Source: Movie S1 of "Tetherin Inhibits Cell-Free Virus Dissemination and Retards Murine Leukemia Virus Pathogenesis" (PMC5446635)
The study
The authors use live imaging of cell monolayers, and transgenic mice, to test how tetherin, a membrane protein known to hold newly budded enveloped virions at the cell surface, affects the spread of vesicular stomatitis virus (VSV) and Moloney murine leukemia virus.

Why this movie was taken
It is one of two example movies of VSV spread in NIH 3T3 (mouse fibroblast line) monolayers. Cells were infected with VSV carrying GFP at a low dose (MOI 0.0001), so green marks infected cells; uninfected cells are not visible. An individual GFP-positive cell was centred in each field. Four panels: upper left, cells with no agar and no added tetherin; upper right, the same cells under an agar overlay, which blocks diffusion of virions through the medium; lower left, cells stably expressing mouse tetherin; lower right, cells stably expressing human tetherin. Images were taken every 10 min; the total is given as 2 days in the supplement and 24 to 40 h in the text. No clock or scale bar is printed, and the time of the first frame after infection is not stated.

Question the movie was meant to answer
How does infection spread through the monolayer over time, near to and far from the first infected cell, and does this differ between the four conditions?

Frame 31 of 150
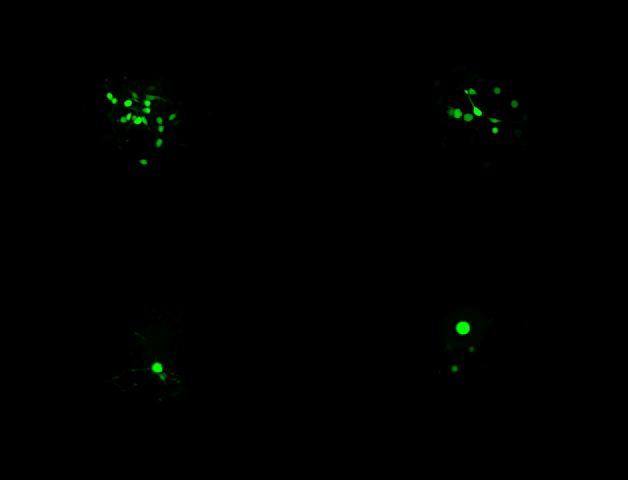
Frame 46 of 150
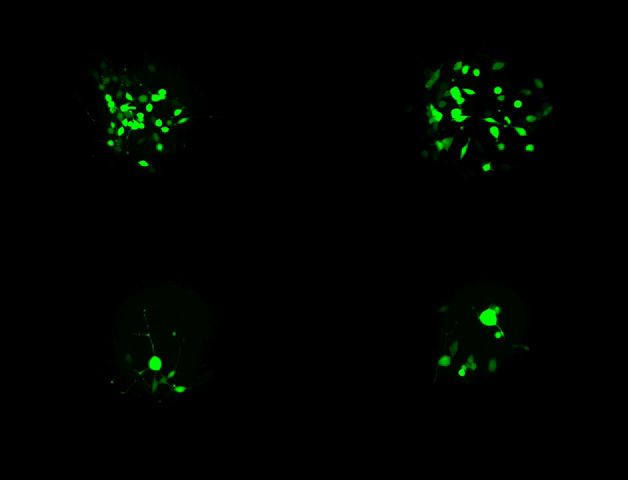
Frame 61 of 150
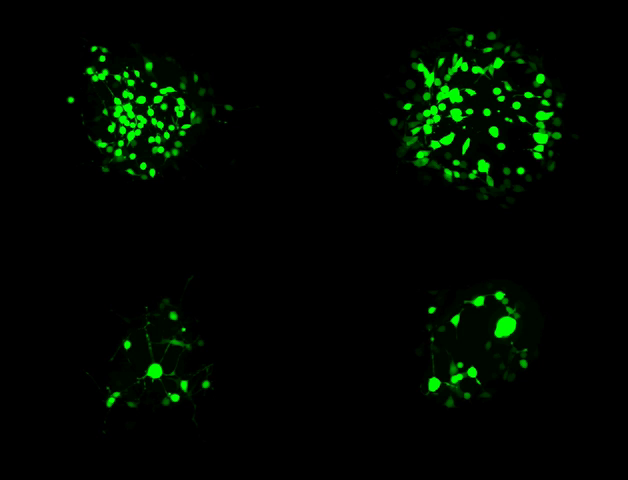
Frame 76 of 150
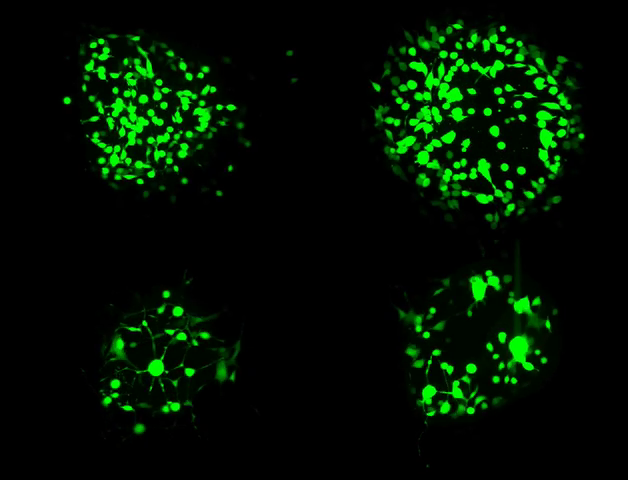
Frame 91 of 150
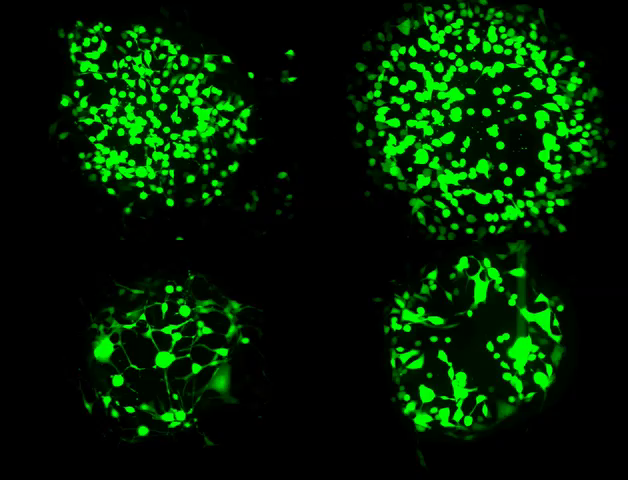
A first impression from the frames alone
Syncytium-like joining starts when only a few cells in the field are infected, too early for infection to acidify the medium in bulk. Seen: the human-tetherin founder enlarges and re-rounds as adjacent cells lose separate outlines, beginning with one to three bright cells in the field; the earlier notes report the same for the mouse-tetherin founder. The tetherin-free fields have more infected cells at the same time and show no comparable large bodies. Established: VSV G normally needs mild acid to fuse membranes. Inference: acidification caused by widespread infection is an unlikely trigger this early. Retained G-bearing virions bridging cells, a local acidic surface, or a property of these cell lines are better candidates. Fusion would also be a route of spread that tetherin need not block.

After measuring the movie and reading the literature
Virus-infected tetherin cells may merge very early
In one movie, the first virus-infected cells in two fields of cells carrying the virus-trapping protein tetherin swell and seem to absorb neighbours while few cells are infected, but the paper already reports such merging, and in a second movie a field without added tetherin looks similar.

VSV normally fuses membranes through its G protein after mild acidification, so infected cells are not expected to merge at neutral pH. The first reader saw large bodies in both tetherin fields of Movie S1 when few cells were infected, and argued against bulk acidification as the trigger.

What cannot be tested comes first: there is no membrane, nuclear or pH signal, so fusion and its cause remain inferences. Two measurements also went against the claim. The tetherin-free control of Movie S2 makes a large early body. And sudden dimming of the first cell, which I had hoped would mark mixing with a dark neighbour, also occurs in 6 of 8 MLV fields without giant bodies, so it may be simple flattening.

What is seen: in 2 of 2 tetherin fields of Movie S1, neighbours lose their outlines into an enlarging founder, beginning before frame 31. The cleanest event is in the human-tetherin field. The only detectable infected cell dims at frames 7-9, then re-rounds with about 3.2 times its earlier area at similar, unsaturated brightness. Only 1 of 8 VSV fields gives this full sequence. At 4-8 bright bodies the largest body is bigger in 4 of 4 tetherin fields than in any of the four others, narrowly in S2; at 9-15 bodies in 3 of 4. Merging lowers the body count and saturation inflates size, so this comparison leans towards the tetherin fields.

The most economical account is local G-driven fusion that NIH 3T3 cells can show without added tetherin and that tetherin makes more common or larger. Retained virions at contacts are a reasonable but untested cause; clone or field variation is a strong rival, with two fields per condition here. Bulk acidification by spreading infection is unlikely, with one detectable infected cell in the field at the first event and about 50 PFU per dish. Mild acidity from another source is not excluded, and published G-driven fusion did use an acid pulse.

The paper already states that tetherin appeared to enhance syncytium formation, notes that this is unusual at neutral pH, and suggests virion accumulation on touching cells. Fig. 1D shows the bodies; Fig. 2 does not measure them; Fig. 3 shows no match for MLV; the supplement has legends only. What remains is a single early onset and a counterexample in one control. In measles, tetherin inhibits fusion instead. Verdict: partly confirmed and essentially reported by the authors.

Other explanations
1. Baseline VSV fusion plus field-to-field or clone variation, not tetherin (0.35). For: S2 control body; human-tetherin lines are selected single-cell clones. Against: 4 of 4 tetherin fields lead at 4-8 bodies; Fig. 1D.
2. Flattening and re-rounding of one cell, or refocusing (0.2 for the frame 7-15 human-tetherin event). For: dimming is common in MLV fields (6 of 8). Against: the re-rounded disc is 3.2 times larger at similar peak. It does not explain the later absorption of separately outlined neighbours.
3. Cells piling up or touching without membrane opening (0.15). For: saturated pixels hide borders. Against: the product re-rounds as one disc and stays large.
4. Saturation and glow only (0.05). Against: the frame 7-15 event is unsaturated.
5. Bulk acidification from widespread infection (0.05). Against: one detectable GFP-positive cell in the field at the first event; ~50 PFU per 35-mm dish; S1 control and agar have more infected cells and smaller bodies. Mild acidity of the dish from another source is not excluded.

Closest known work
Nearest: PMC5446635, the source (opened): same movies, syncytia enhanced by tetherin, neutral-pH remark, retained-virion speculation. Left as new: the onset with one detectable infected cell (1 field) and the S2 control counterexample.
PMC6045571 (opened): live VSV G cell-cell fusion in HeLa after pH 6.0, complete within minutes; no tetherin, no infection, acid was applied.
PMC5720808 (opened by keyword): VSV G partly antagonises tetherin; mentions low-pH G fusion; no tetherin effect on syncytia in the passages found.
PMC6723339 (opened by keyword): tetherin INHIBITS measles cell-cell fusion, the opposite direction with another virus.
PMC2887479, PMC3017029 (abstracts only): tetherin restricts HIV-1 cell-to-cell transmission; not fusion.

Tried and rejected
Founder dimming alone as a sign of fusion: rejected, since it also occurs in 6 of 8 MLV fields. Fixed-region brightening of neighbour processes: rejected, the drifting founder enters the region. Comparison by frame number: replaced by matched body count because spread rates differ. The claim that tetherin-free fields lack such bodies: rejected because of S2 control. Cannot be run from these files: two-colour content mixing, nuclear counts, pH, G blockade, tetherin mutant, independent clones. Six literature searches found no second report of tetherin-enhanced VSV syncytia; this is a limited search.

